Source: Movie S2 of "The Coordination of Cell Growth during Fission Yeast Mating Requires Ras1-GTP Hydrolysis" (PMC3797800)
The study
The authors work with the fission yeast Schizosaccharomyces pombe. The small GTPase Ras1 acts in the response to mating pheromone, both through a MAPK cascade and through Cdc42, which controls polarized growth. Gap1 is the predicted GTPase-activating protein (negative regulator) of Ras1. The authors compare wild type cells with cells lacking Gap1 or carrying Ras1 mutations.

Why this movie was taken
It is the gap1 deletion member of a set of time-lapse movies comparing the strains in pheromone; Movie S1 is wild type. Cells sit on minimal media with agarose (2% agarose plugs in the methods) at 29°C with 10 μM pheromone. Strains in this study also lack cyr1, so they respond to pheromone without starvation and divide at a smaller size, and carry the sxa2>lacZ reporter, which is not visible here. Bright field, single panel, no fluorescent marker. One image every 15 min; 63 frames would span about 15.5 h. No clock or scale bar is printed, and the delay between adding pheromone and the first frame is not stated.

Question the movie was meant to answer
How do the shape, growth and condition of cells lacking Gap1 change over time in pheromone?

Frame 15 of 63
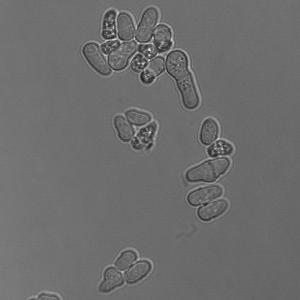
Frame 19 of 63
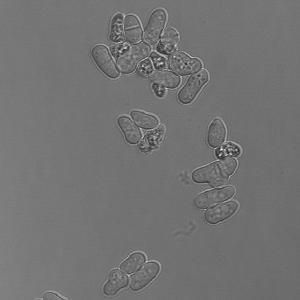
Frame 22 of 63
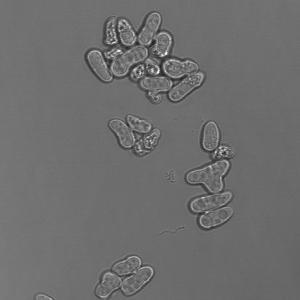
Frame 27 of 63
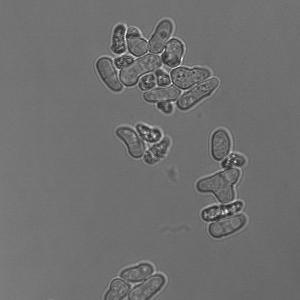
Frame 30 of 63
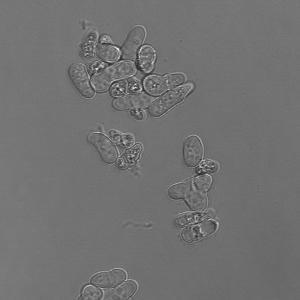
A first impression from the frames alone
Survivors of one-sided lysis regrow beside the division scar, off the old axis, and carry the dead sister as a side tag. Seen: the lower-edge cell septates (frames 9-11), one half shrinks to a small granular ball (13), and the survivor then lengthens past it (16-19), so the ball hangs from its mid-flank to the end. The top survivor (24 onward) also lengthens roughly across its original axis, with the remains on its flank. The ragged oval sends a finger past its sister's remains (41-54). Inference: the scar or the corpse blocks the centre of the new end, while polarity machinery persists at its rim and restarts growth beside it. This would give a repeated geometry of recovery, beyond simple survival of one daughter. Cell rotation could produce part of the apparent axis change.

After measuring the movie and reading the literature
Survivors can grow beside the division scar
In three burst-sister pairs the surviving fission yeast cell grew past its dead sister's remains, but only one of them clearly grew from the scar side alone, and living sisters, including some wild-type ones, also grow beside the division site, so the corpse is not needed.

Untested first: no scar stain or Cdc42 marker exists for the three S2 cells, and no sister was killed on purpose, so the cause in those cells is inferred.

When a fission yeast cell without Gap1 divides in pheromone, one daughter often bursts. The first reader saw three survivors grow beside the scar, off the old axis, with the remains as a side tag.

All three do grow past the remains, but they do not share one geometry. The lower cell swings with its dead sister by about 45-60 degrees between frames 16 and 17, a hinge movement. Afterwards its scar-side end advances from 9 to 35 px from the remains while the other end dips from 21 to 15 px and returns to 21. The top survivor truly lengthens along the scar face, yet at both ends. The oval's finger passes the remains but stays near the old axis. Thus one-sided growth is clear in 1 of 3 and a new axis without rotation in 1 of 3.

Other movies show that the corpse is not required. Side tags recur in two S3 cells and one S4 cell, but in one S3 pair the larger sister had already elongated past the other before the other died. In S6, gap1 deletion with an active-Cdc42 marker, 4 of 6 daughters of living pairs and 1 of 1 survivor carry a cap at the rim beside the division site. Early peaks lie 3-5.5 px from one septum end and 30-38 px from the other. In wild-type S5, 2 of 3 visible daughters do the same; in S1, 1 of 2 by shape.

Several measurements go against a general rule. The upper S6 pair was not resolved (20.5 and 21.4 px at frame 22). One of its cells had a cap elsewhere; one lower-pair cell switched ends by frame 98; the survivor's cap left the rim by frames 60-70. One wild-type sister grew from its far end and another made no shmoo.

I conclude that growth beside the scar is a common pheromone response in these few cells and can produce the side tag. A special recovery from lysis is not supported; a blocking role for the scar is untested. The source's Fig 9 displays paired rims without comment, and its read text does not discuss survivors. The nearest opened paper, PMC3475658, reports branching beside septa and limits on new-end growth in cytokinesis mutants. What remains new is small: a handful of burst-sister cases.

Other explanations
1. Corpse redirects growth. Fits rim position; against it, the geometry occurs with living sisters (4 of 6 daughters in S6, 2 of 3 in S5) and before death in 1 S3 pair. About 7% as the necessary cause. The scar itself keeping growth off the centre is untested and compatible with the best explanation.
2. Rotation only. Explains the f16-17 swing; fails for the later one-sided 26 px (lower) and the top cell's steady scar face. About 5%.
3. Old-end growth with sliding debris. The lower cell's far end stays 15-21 px from the debris; a 6 px slide is possible, 26 px is unlikely. About 8%.
4. Crowding and free space. Neighbours touch the lower and top survivors; isolated S3 survivors carry similar tags, but their growth was not measured. About 15-20% overall, perhaps 40% for the top cell.
5. Gap1-specific failure to focus. Not needed for the shared geometry; could explain the top cell's growth at both ends. Untested.

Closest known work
Nearest opened: PMC3475658 (passages). Same: division remnants affect new-end growth, and connected cells branch adjacent to septa. Differs: vegetative cytokinesis mutants, no pheromone, no dead sister. What is left as new: a few cases in pheromone where the survivor of a burst sister grows past its remains.
PMC3797800 (source, opened): Fig 9, S5 and S6 show Cdc42 at adjacent rims in living pairs without comment.
PMC8789285 (passages): siblings mate soon after division; the passages do not map growth to the scar.
PMC13108886 (passages): ras1.G17V prolongs Cdc42 activation; no matching passage on lysis survivors.
PMC6070293, PMC13741952, PMC3582507: abstract openings only (Ras1 patch model; old-end dominance; budding-yeast polarity beside the division site).

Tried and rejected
Phase correlation drifted; gradient matching failed at f30, corrected by hand. Middle-group crops were off-centre and not used, so its bean-shaped survivor was not followed. Automated S5 peaks were caught by nuclei and edge cells, so S5 is by eye only. S6 late distances lack drift correction and merge both sisters' caps; not used. My first report claimed that living pairs keep rim caps for hours; narrowed to 3 cells because one pair member and the survivor moved theirs.

